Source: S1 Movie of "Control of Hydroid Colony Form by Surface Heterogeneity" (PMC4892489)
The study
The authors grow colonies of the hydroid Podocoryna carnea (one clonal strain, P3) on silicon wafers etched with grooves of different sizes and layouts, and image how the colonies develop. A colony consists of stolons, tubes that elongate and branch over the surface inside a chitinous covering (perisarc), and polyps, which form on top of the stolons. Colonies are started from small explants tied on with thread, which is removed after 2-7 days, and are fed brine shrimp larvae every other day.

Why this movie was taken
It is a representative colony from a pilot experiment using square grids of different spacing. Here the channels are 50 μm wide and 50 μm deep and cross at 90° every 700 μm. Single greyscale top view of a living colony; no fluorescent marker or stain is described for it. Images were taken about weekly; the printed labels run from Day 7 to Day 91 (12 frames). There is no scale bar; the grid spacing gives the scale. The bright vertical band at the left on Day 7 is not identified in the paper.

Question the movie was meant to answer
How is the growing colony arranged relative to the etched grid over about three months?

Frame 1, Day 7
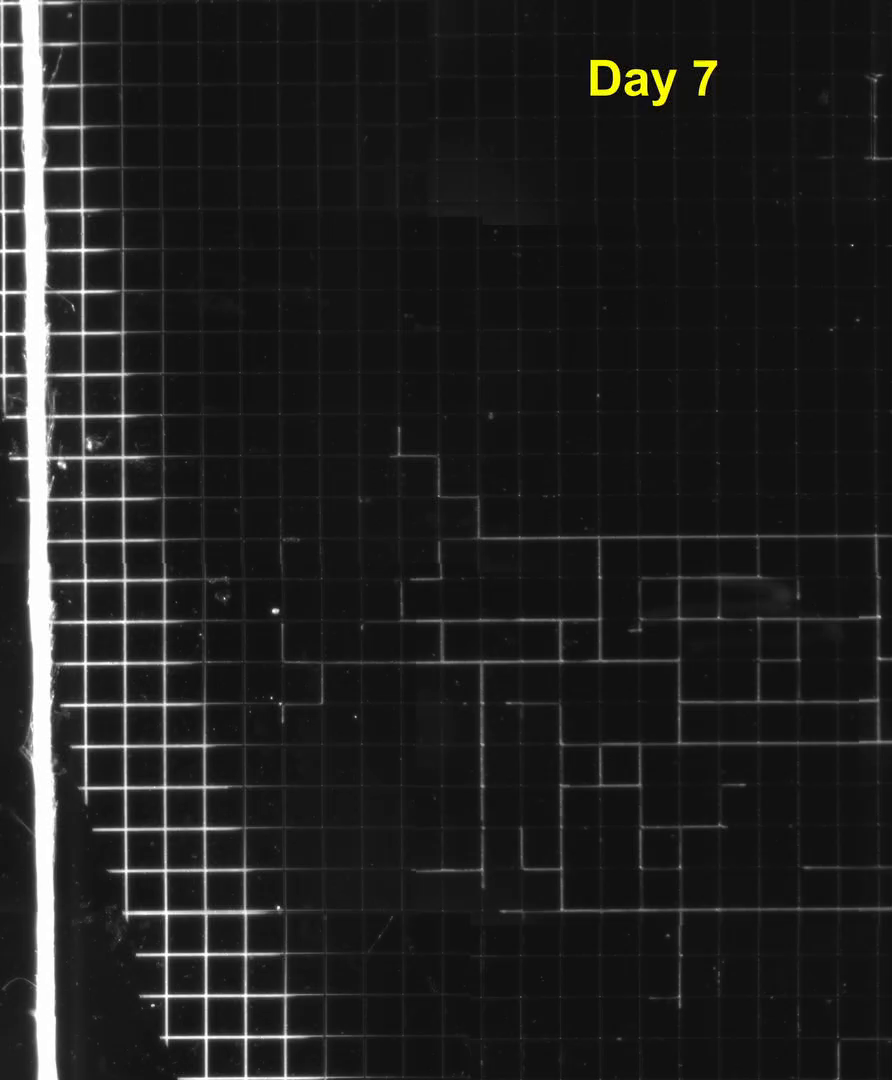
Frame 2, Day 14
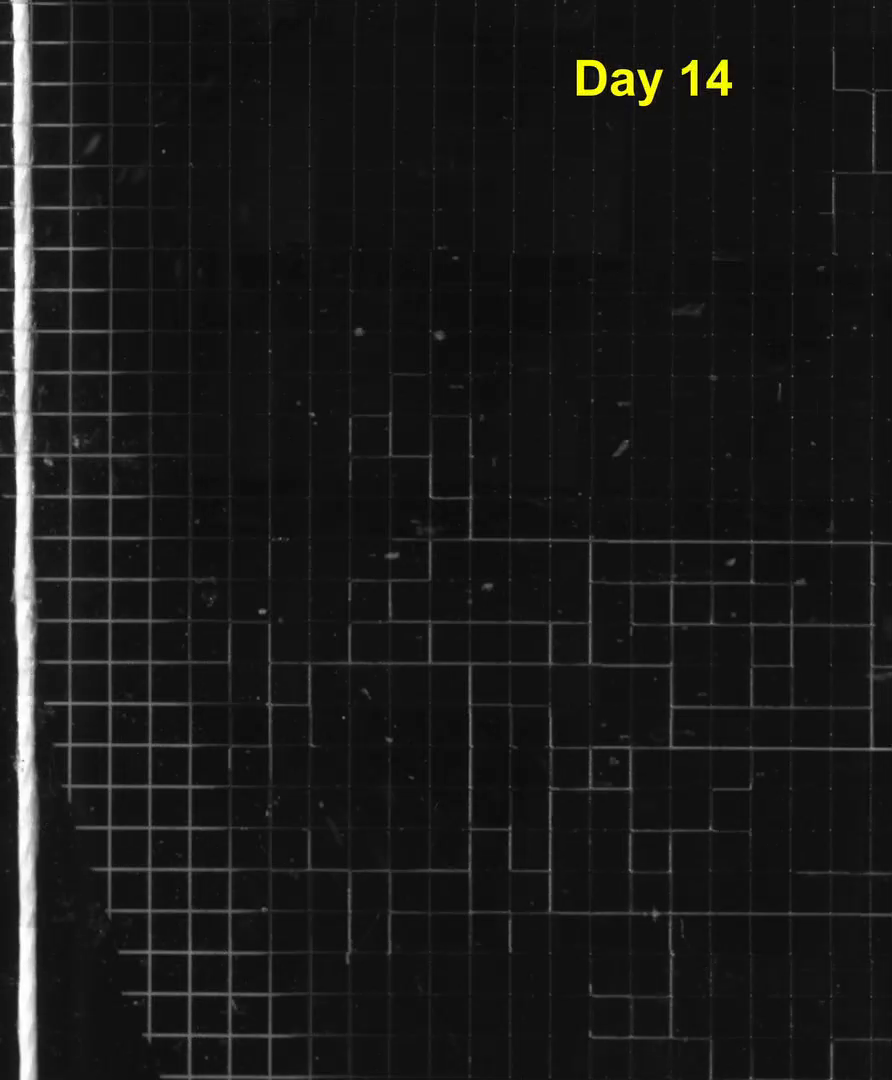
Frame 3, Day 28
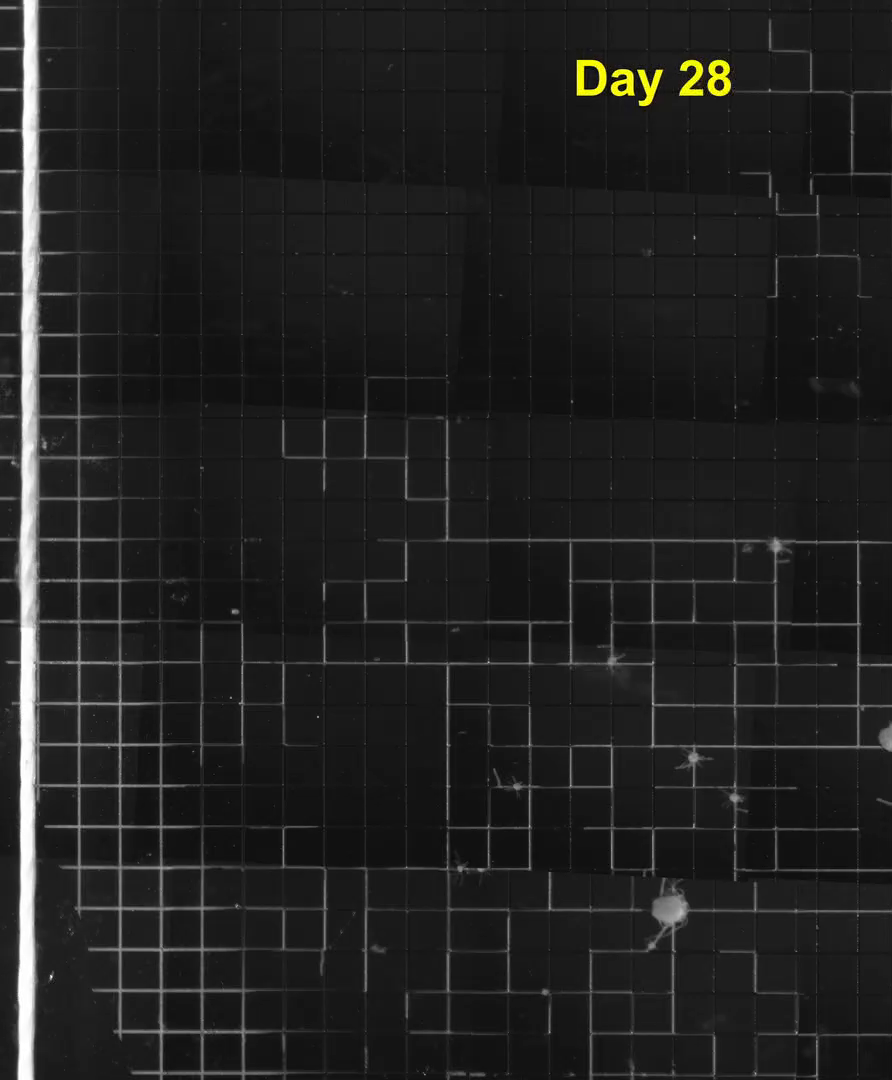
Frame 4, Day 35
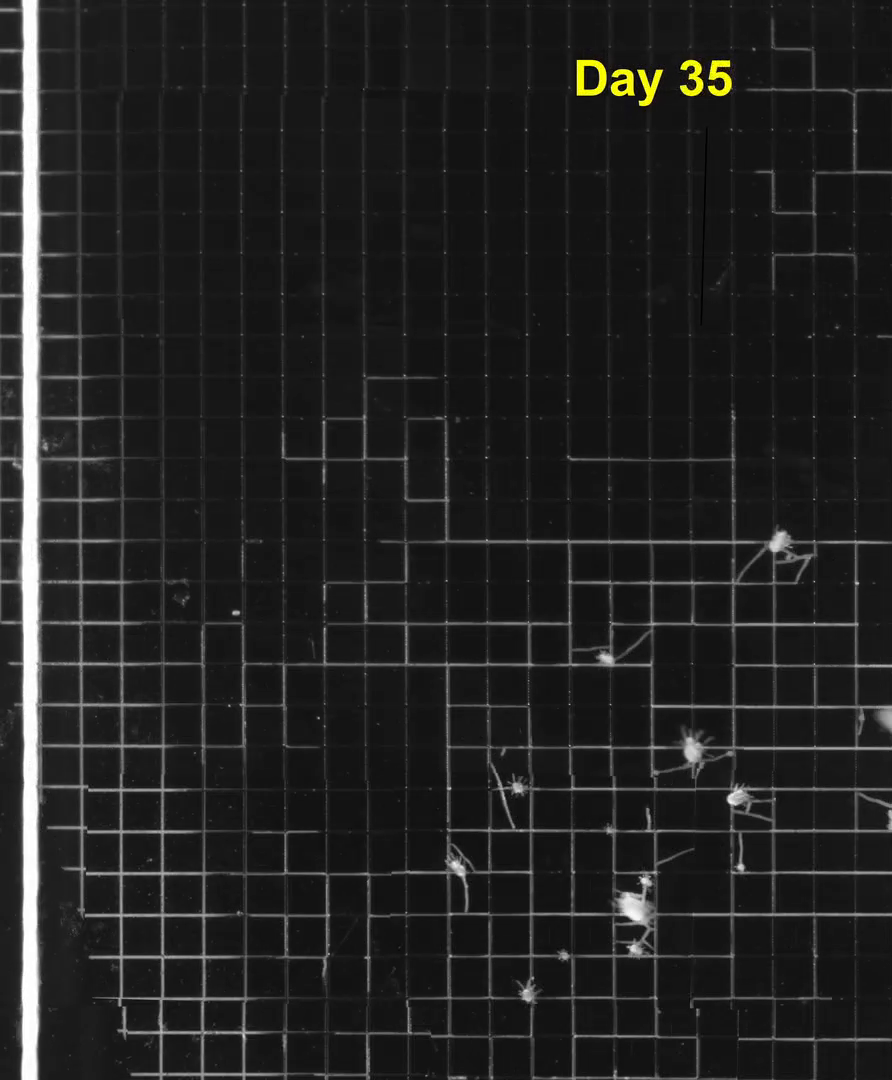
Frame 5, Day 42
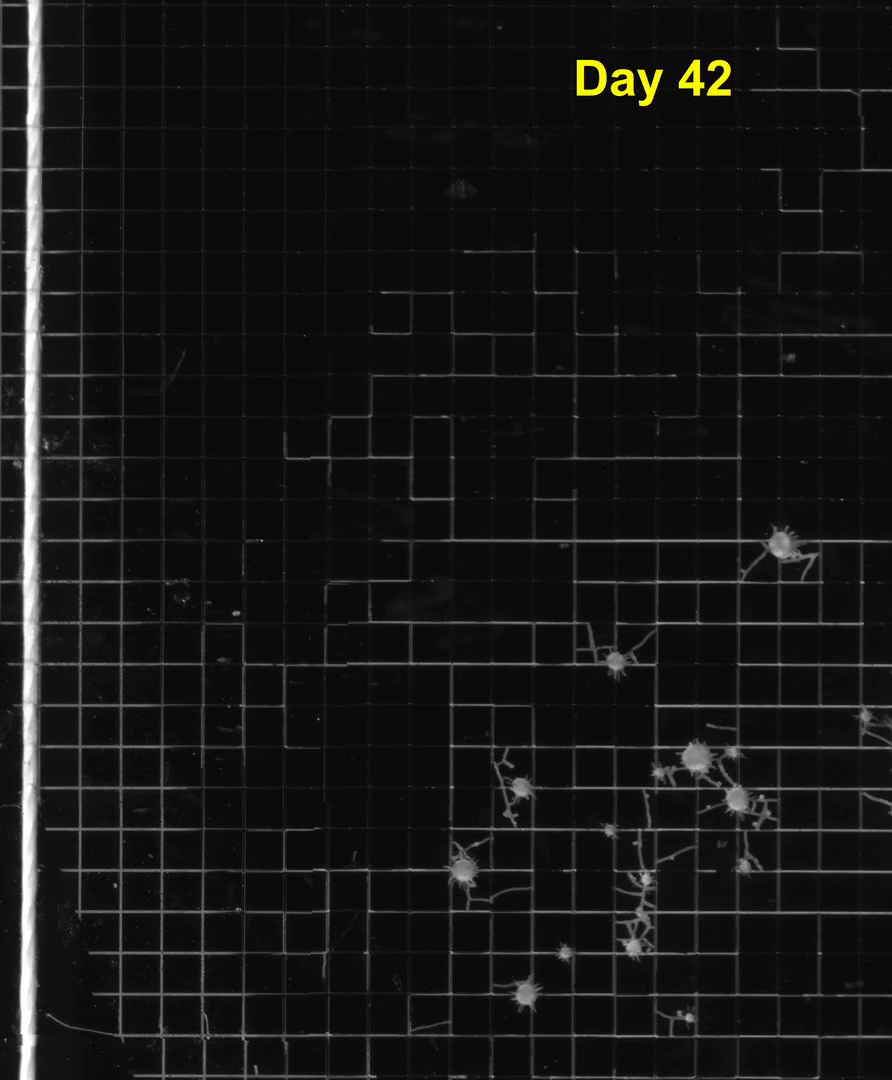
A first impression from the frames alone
Plateau tubes sprout beside polyps while nearby channels are still empty. Frames: oblique tubes leave the neighbourhood of a few polyps at Day 28 and more at Day 35, when the local channel network still has missing segments and most of the wider grid is unoccupied. Inference: overflow from filled channels cannot by itself explain the first escapes. A polyp-associated cue (local food, raised pressure, or budding from the upper face of the stolon, where there are no groove walls) may start a second growth mode while groove-following tips continue elsewhere. This weakens the simple overflow idea in the summary, although overflow may still explain later mesh density. Whether the nearest empty channel was reachable from each sprout is not resolved.

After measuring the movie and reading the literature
Polyp-side tubes leave grooves before channels fill
In this hydroid colony 16 of the 17 first tubes counted off the etched grooves lie beside polyps while a quarter of the nearby horizontal channels are still empty, as the authors themselves report and explain; two weeks later a few similar tubes appear in a new area with no visible polyp near them.

The cause of these tubes is untested: no polyp was removed or fed selectively, images are weekly, and vertical channels could not be scored. What can be judged is where the first tubes appear and whether the grid was full.

The first reader saw tubes on the flat plateaus beside early polyps while channels were still empty. That is correct. At Day 35, 16 of 17 tubes counted by eye lie within one grid spacing of a polyp, against 22% of random points, and 12 of 14 polyps have such a tube. An automatic pixel measure agrees, 79% against 16%, and the detector found almost nothing there at Day 7 and Day 14. Meanwhile 30 of 121 horizontal segments were empty. A full grid is therefore not needed. A strictly local version of overflow survives: only 3 of 15 tubes had an empty horizontal segment within one spacing, against 45% of random points, although the excess in local occupancy was not significant (p=0.18).

The interpretation is the paper's own. It states that new tips emerged from polyp bases and began to populate the plateaus, citing this movie, and calls this unsurprising because polyps pump nutrients into the network and more connections lower flow resistance. Fig 6B shows it with channel segments missing and Fig 9 shows stolons leaving polyp bases. Earlier work on the strain reviews evidence that feeding promotes branching. The overflow idea belongs to the summary, not to the paper.

One feature goes beyond a simple polyp cue. In the upper left, where nothing off-groove was detected at Day 42, 7 counted tubes at Day 49 had no visible polyp within 1.4 spacings, with 30 of 98 horizontal segments empty. By Day 56, 4 to 6 of the 7 had a polyp within 0.6 spacing (1.4 to 2.2 expected, p=0.043 or lower), but at Day 63 only 3 to 4 did (p=0.08 to 0.19). Polyps may sometimes form on escaped tubes, but this is a weak lead from one colony, and tiny buds could be missed.

Other movies give mixed support. The 150 µm grid shows no obvious oblique mesh around polyps. The logo colony crosses its bare margin early, in places without a visible polyp.

Verdict: a real observation, already reported and explained in the source. Hourly side views of new plateau tubes in polyp-free areas would test the remaining lead.

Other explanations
1. Local overflow at polyp bases. For: only 3 of 15 tubes have an empty horizontal segment within 1 spacing against 45% of random points. Against: occupancy excess not significant when the pattern is shifted (p=0.18); 13 of 15 have one within 2 spacings; at Day 49 5 of 8 tubes have one within 1 spacing and surroundings are average (0.70 against 0.71). About 20% as main contributor; not excluded.
2. Reverse order: polyps form on tubes that already left the groove. For: of 7 polyp-free Day 49 tubes, 4-6 had a polyp within 0.6 spacing at Day 56, against 1.4-2.2 expected (p=0.043, 0.005, below 0.003 by setting). Against: at Day 63 only 3-4 of 7 (p=0.19, 0.085, 0.077). Sequence in the older region is unresolved. About 25% as an important contributor, not exclusive.
3. Weaker groove guidance with surface age, film or colony state. For: in the sampled regions polyp-free tubes were seen at Day 49, not Day 7 or 14. Untested; about 20% for the Day 49 tubes.
4. Artefact (sideways polyps, tentacles, seams). Against: persistence, branching, blank controls. Under 3%.

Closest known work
PMC4892489 (source, opened): nearest; same phenomenon, same polyp-base origin, and a nutrient and flow explanation. Left as new: counts of distance and occupancy, and the weak lead on polyp-free tubes.
PMC4567339 (passages opened): same strain; reviews that feeding promotes lateral branching and that the fed side has a dense hydrorhiza. No grooves; some tips beside the fed polyp did not grow.
PMC3743812 (passages opened): older polyps have stolon branches grown near their base that join the polyp-stolon junction; no grooves.
PMC4582120 (search result only, not opened): polyp-stolon junction signalling.

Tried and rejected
Vertical-channel occupancy dropped: wall reflections gave no clean split. A first polyp-gain test with a partly hand-picked polyp list (6 of 7, p=0.004) was replaced by automatic lists at three settings, where Day 63 is not significant. The first set of 15 tubes left out two real ones; the recount uses 17, one of which is 2.19 spacings from any polyp in view. Local crowding as a clean explanation: tested, neither shown nor excluded.

